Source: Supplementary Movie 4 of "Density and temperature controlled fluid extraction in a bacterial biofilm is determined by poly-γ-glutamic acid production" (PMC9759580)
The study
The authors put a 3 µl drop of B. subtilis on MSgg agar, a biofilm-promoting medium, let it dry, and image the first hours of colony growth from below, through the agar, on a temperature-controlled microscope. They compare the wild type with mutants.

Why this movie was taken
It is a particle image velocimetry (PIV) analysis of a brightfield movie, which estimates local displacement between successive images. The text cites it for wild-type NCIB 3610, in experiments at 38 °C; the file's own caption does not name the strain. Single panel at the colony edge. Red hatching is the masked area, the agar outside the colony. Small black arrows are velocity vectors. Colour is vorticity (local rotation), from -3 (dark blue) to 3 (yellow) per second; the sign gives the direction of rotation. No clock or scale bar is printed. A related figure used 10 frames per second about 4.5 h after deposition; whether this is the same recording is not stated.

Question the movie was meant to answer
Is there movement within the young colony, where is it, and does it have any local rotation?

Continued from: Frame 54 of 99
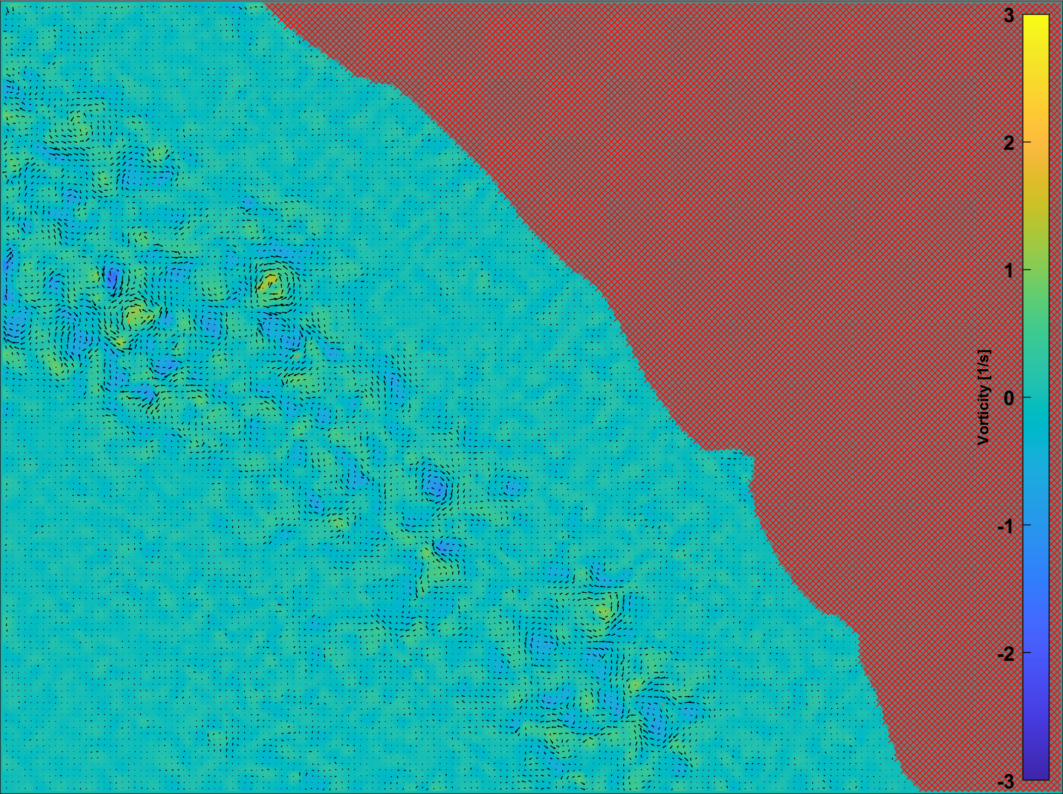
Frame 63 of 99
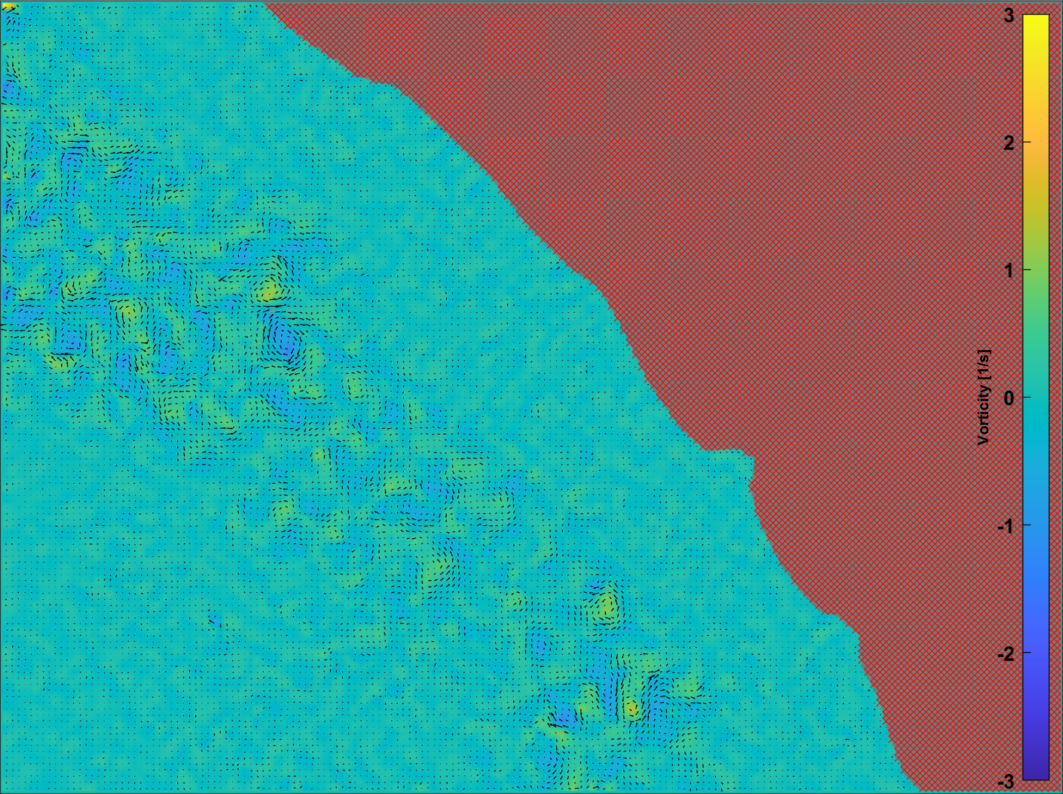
The swimmers beside the rimward whirl now build a counter-rotating partner that becomes at least its equal. The opposite-sense patch that had split earlier rounds up again within about three frames and keeps its place, with vectors circling a core of about 1–1.5 per second. The rimward whirl survives in place, but its rotation stretches and shrinks to a smaller core. Cells along their shared border can move the same way, so the pair probably shares a stream, supporting the earlier alternating-vortex idea. Some vectors between them look interpolated, so that stream's detail is uncertain.

The larger whirl elongates and then dwindles to a small patch among many weak, mixed-sense ones, and the opposite-sense whirl midway along the band breaks up. Coordination is therefore moving between groups of swimmers while motility continues. Farther along, the broad whirl becomes more compact. Beside it the old fast lane does not return; cells instead form new lanes running steeply across its former course, between narrow strips of alternating rotation. At 0.1 s per frame, the broad whirl has lasted about 6 s, a little under half a turn, which modestly favours local stabilisation. The rim and deep interior remain quiet.

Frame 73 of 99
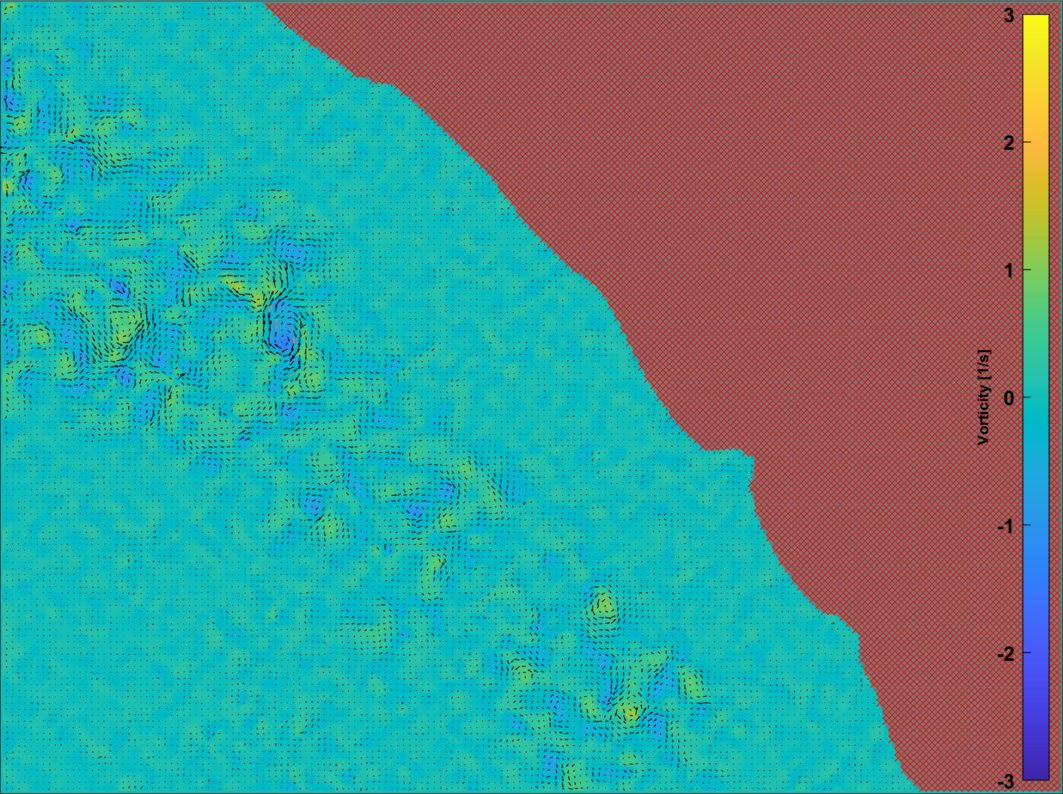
The swimmers around the busiest patch are handing dominance from the long-anchored rimward whirl to its counter-rotating partner. That partner holds its place and strengthens from about 1–1.5 to nearly 2 per second, then lengthens, with long opposing vectors along its flanks. The rimward whirl flickers between compact and stretched forms before being drawn into an arc, then a strip trailing back along the band. Cells streaming between the two probably sustain the partner while shearing the older whirl, though some vectors in the partner's core look interpolated.

Farther back, the larger whirl first breaks into a sinuous chain of patches, then gathers into a round vortex near 1.2 per second and spreads into a broader, weaker one with vectors circling it. Its dwindling was therefore not permanent: cells there can re-coordinate within about half a second, if frames are 0.1 s apart.

The broad whirl farther along the margin persists, now just over half a turn on that timing, further supporting local stabilisation. The rim and deep interior remain quiet.

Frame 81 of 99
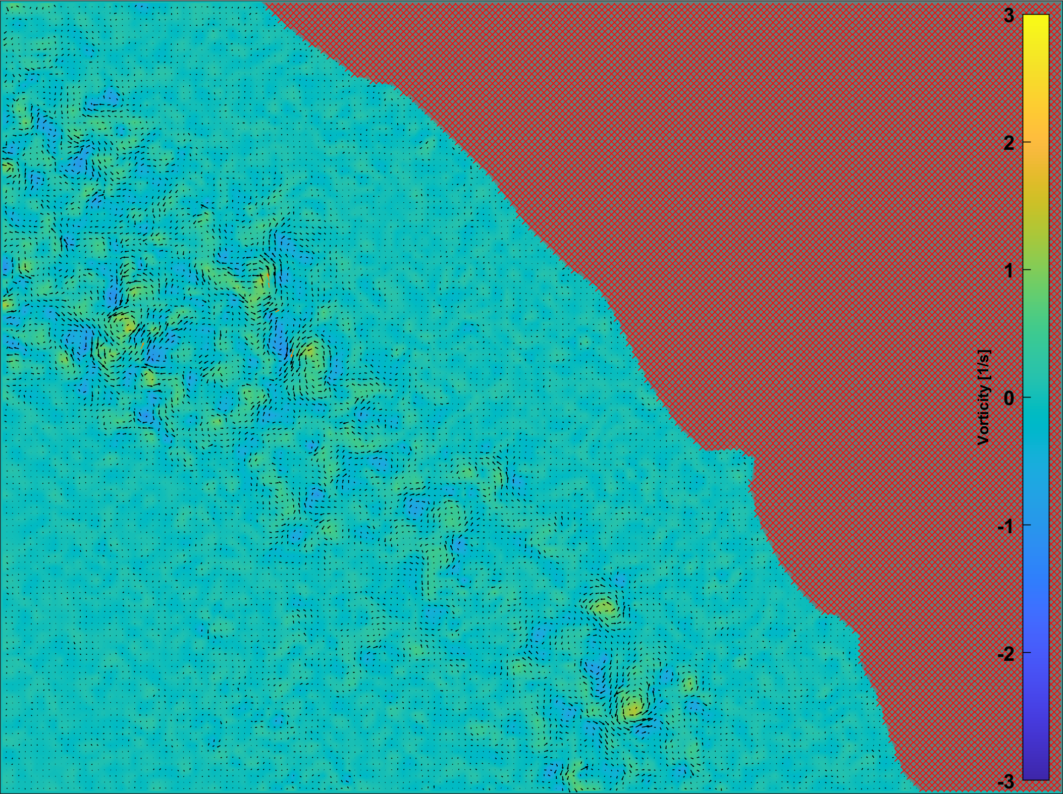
The swimmers do not complete the handover described last time. The counter-rotating partner, after nearly 2 per second, narrows into a strip and dwindles to about 1 per second, while the rimward whirl gathers again into a compact core near 1.6, though interpolated vectors there make that peak uncertain. It then stretches and weakens too. On the partner's far flank, a weak same-sense strip grows into a rounded whirl of up to about 1.4 per second with vectors circling it. Cells streaming along the partner's edge probably feed this new rotation, so the vortices behave as a linked row that trades strength.

The larger whirl holds a broad ring of circling vectors for roughly half a second, at 0.1 s per frame, then breaks into uneven patches. Farther along the margin, shear beside the fast lane rolls up into a compact whirl near 1.5 per second. The neighbouring broad whirl persists at about 8 s, or some 0.6 of a turn. The rim and deep interior remain quiet.

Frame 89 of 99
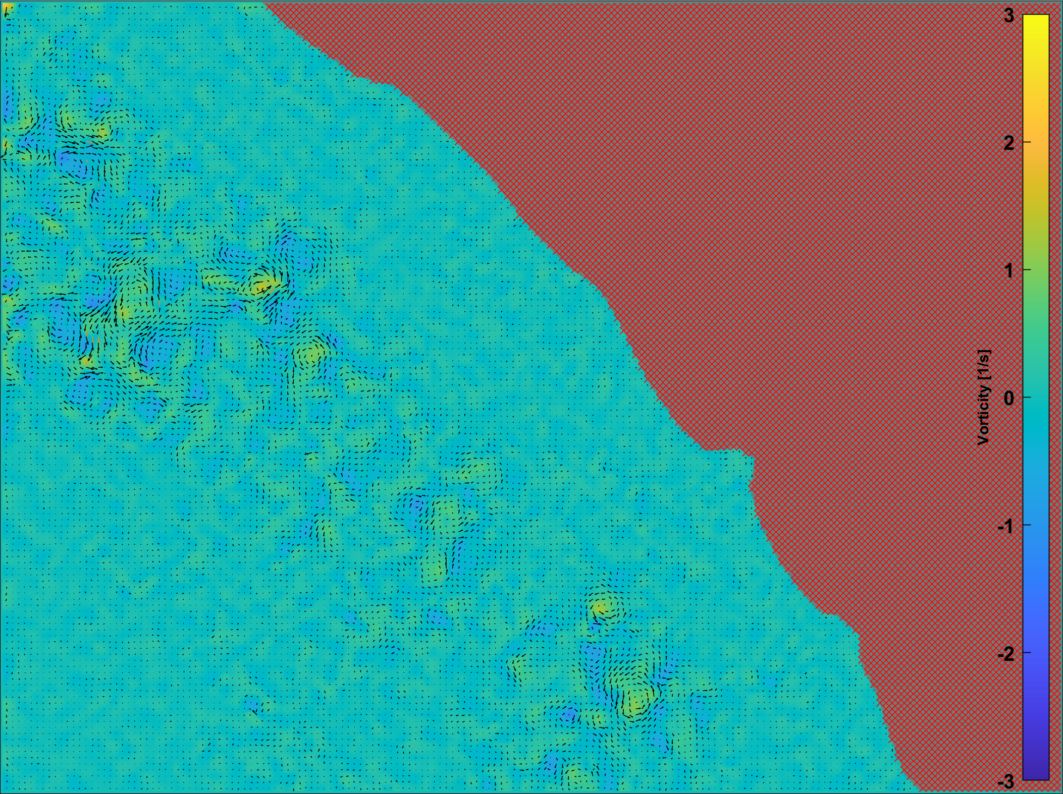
The swimmers around the busiest patch restore the long-lived rimward whirl, so its latest weakening was another fluctuation. The whirl tightens to about 1.5 per second, stretches into an arc, then recovers a core of similar strength within a few frames. Its same-sense neighbour across the weakened partner also stays in place, flickering around 1–1.4. Two whirls can thus survive without a strong counter-rotator between them, which limits the earlier idea that vortices simply trade strength.

The larger whirl does not re-form. Beside its remnants an opposite-sense core briefly nears 2 per second, then disperses, and a broader opposite-sense whirl gathers nearby. Cells there are probably realigning faster than any one circulation can settle, though some vectors look interpolated.

Farther along the margin, the newly compact whirl elongates, tightens and broadens, while its long-lived neighbour persists, now smaller than it began: at 0.1 s per frame, nearly 9 s, or just over 0.6 of a turn. Some sites therefore do seem to favour lasting rotation. The rim and deep interior remain quiet.

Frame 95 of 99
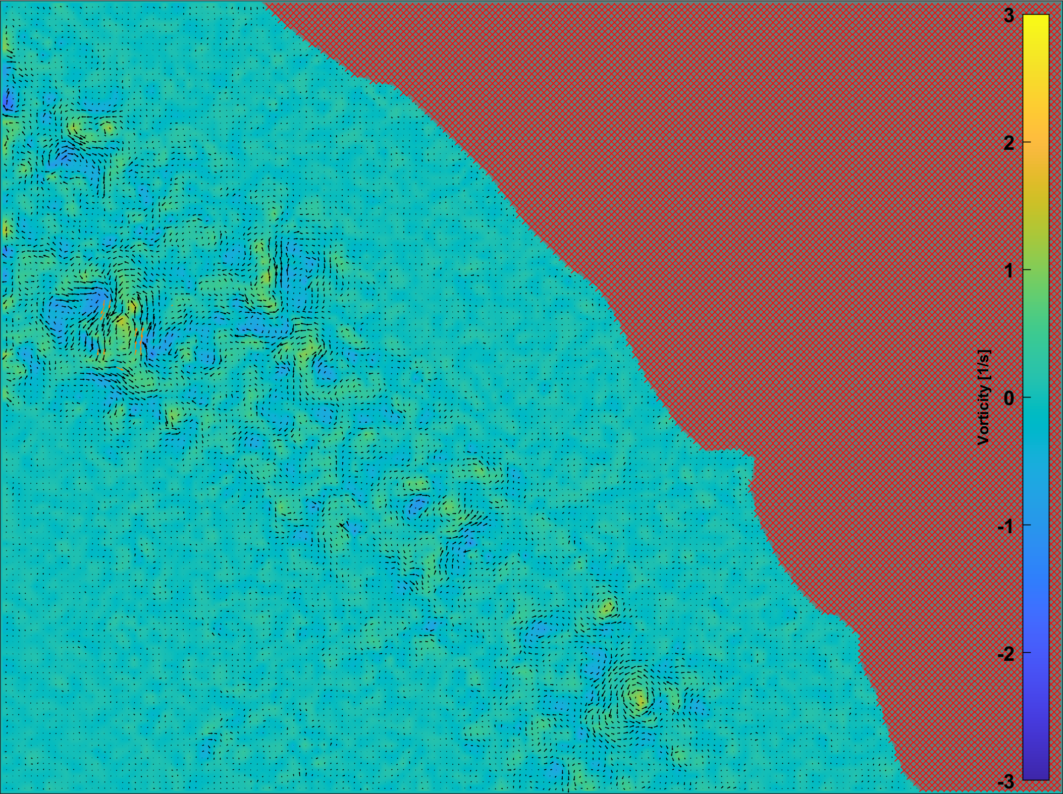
The swimmers shift coordination from the rimward whirl to the site of the larger whirl, which had looked dispersed. There, separate same-sense patches join over about three frames into an elongated strip, then broaden into a region near 1.3 per second, with long opposing vectors along its sides and a strengthened opposite-sense patch beside it. The larger whirl's loss was therefore temporary, though some vectors in its core look interpolated.

The rimward whirl holds a core just under 2, then within two frames collapses into a strip beside long parallel vectors. Its cells have probably straightened into a stream, turning closed rotation back into shear. Its same-sense neighbour stays but weakens slightly, so the pair is not locked together.

Farther along the margin, the younger whirl that rolled up beside the fast lane becomes the dominant one there, a rounder core inside a wide ring of circling vectors. Its neighbour, the whirl that has kept its sense since the start, contracts to a small core near 1 per second; at 0.1 s per frame it has lasted over 9 s, about 0.7 of a turn. That site still favours one direction of rotation, but its circulation is shrinking. The rim and deep interior remain quiet.

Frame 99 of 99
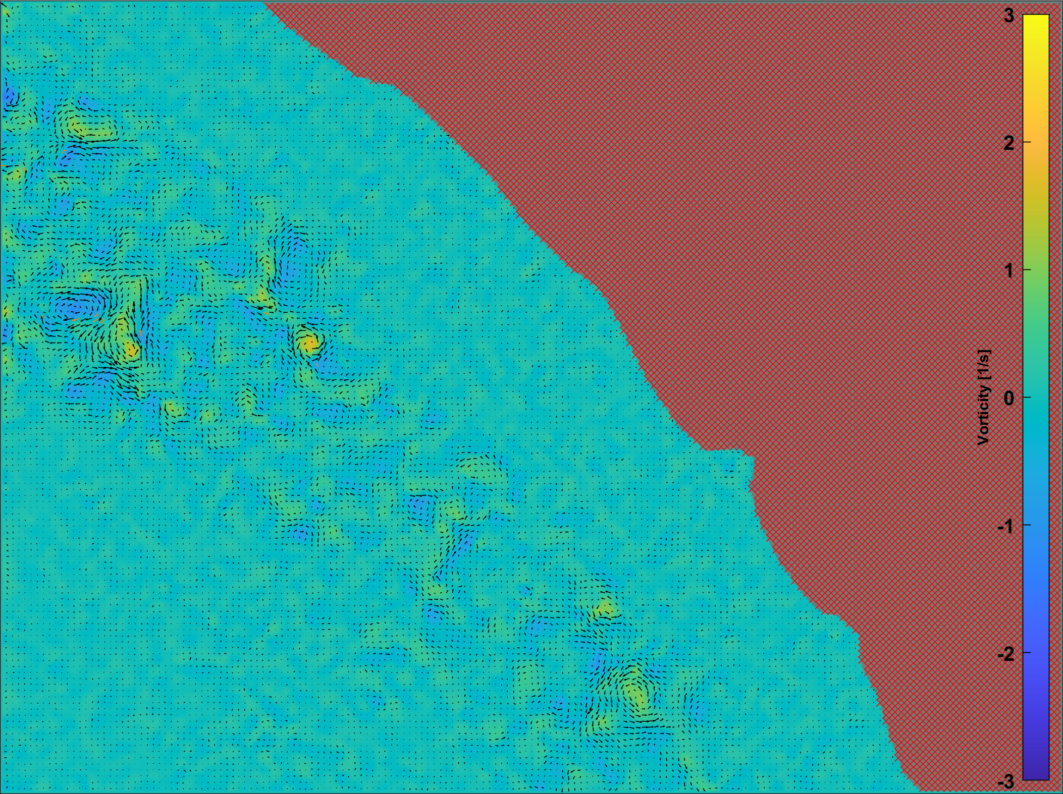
The swimmers tighten the rimward whirl's same-sense neighbour into the sharpest vortex near the rim. Its patch shrinks over about three frames into a round core near 1.7 per second with vectors circling it, while the rimward whirl stays a strip with a brief bright end. Cells leaving that strip may feed the neighbour, but the vectors cannot trace them. Farther back, the larger whirl's rotation concentrates at one end beside a lasting opposite-sense patch, so counter-rotating pairs still form, although some vectors there look interpolated.

Farther along the margin, the younger whirl peaks near 1.7, then stretches, still inside the wider ring of moving cells. The long-lived whirl beside it survives as a small core near 1 per second, with cells streaming past rather than circling it evenly. At 0.1 s per frame it spans nearly 10 s, perhaps 0.7 of a turn, so its site probably favours one sense of rotation without fixing its form.

The colony thus sustains turbulence-like flow, with whirls of both senses, in a band behind its nearly still rim. Flagellar swimming remains the likely motor, but this movie alone cannot test it.

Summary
A young *B. subtilis* colony holds a mechanically active band of cells behind a nearly still rim, with a quiet interior farther back. Within the band, cells stream and curl into whirls of both senses, with cores typically 1–1.5 per second and brief peaks near 2. If frames are 0.1 s apart, the movie lasts about 10 s, far too short for growth to cause this motion. Flagellar swimming in a wet, crowded layer is the likely motor, with neighbours probably aligning and dragging fluid together.

Opposite-sense patches crowd the busiest region from the start (0 s). There a fast lane curls up into a whirl by frame 26 (about 2.5 s), and alternating vortices surround it at frame 47 (4.6 s). A counter-rotating partner dominates near the rim at frame 73 (7.2 s), then declines; by frame 99 (9.8 s) a same-sense whirl is strongest there. Farther along the margin, a broad whirl keeps its place and sense throughout but loses about half its area near 4 s; by the end a younger whirl beside it, where cells had earlier turned the other way, is the wider one. The band itself does not visibly spread.

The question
Yes: cells move within the young colony, mainly in a patchy band following the margin but set back from it, and their flow includes local rotation of both senses. Frames 1, 26, 47, 73 and 99 all show this; closed circulation is clearest in the compact whirls at frames 26 and 99, whereas elongated strips are partly shear. This movie gives no lengths, but the paper's companion speed map has the same margin, band and whirls, and speeds in metres per second. Combined with the vorticity, it puts the band roughly 0.13–0.37 mm behind the margin, with its fastest streams near 7–8 µm per second.

The movie answers presence, location and rotation clearly for the area analysed. Stillness of rim and interior is likely but not certain: deep-interior rotation values only jitter from one frame to the next, as expected of texture that stays in place, but PIV can miss motion where texture is poor or changes too fast. In a separate brightfield movie from the paper (10 frames per second; strain and age not matched here), the rim stays fixed while image texture changes throughout the visible interior, so a narrow band need not be general. Peak values are uncertain near interpolated vectors. This movie cannot identify the motor or confirm the strain.

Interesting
1. Several sites keep one sense of rotation for nearly the whole movie: the broad whirl, the rimward whirl, the larger whirl and the rimward whirl's counter-rotating partner. Others reverse, including the sites of the two whirls that strengthen late. Memory is therefore patchy rather than special to one whirl, and no whirl completes a turn in 10 s. Local liquid depth or packing could stabilise some sites, or the movie may simply be short compared with the flow's lifetime. Confidence is high for the pattern, low for the cause; minutes-long recordings combined with thickness maps would test it.

2. The band's edges stay put while flow inside reorganises, in places within fractions of a second. Boundaries set by wetness, matrix or cell type could confine swimmers; in *B. subtilis* biofilms, EpsE, made from the matrix operon, acts as a clutch that stops flagella (PMC3000366). Confidence is high for confinement over this interval, low for its cause. Motility and matrix reporters, single-cell tracking, added liquid, and *hag* (flagellin) and matrix mutants would separate these explanations.

3. Whirls share a length scale only loosely: with the companion map's scale, the fastest flow circles at radii of roughly 11–25 µm. In *B. subtilis* swimming among micropillars, vortex order is best when pillar spacing matches the intrinsic vortex size of free bacterial turbulence, 60–90 µm (PMC6203773), so cell length, density or layer depth may set a preferred size here too. Confidence is low to moderate, since PIV window size can impose a scale. Velocity correlations across several window sizes, with cell length and depth varied, would test it.

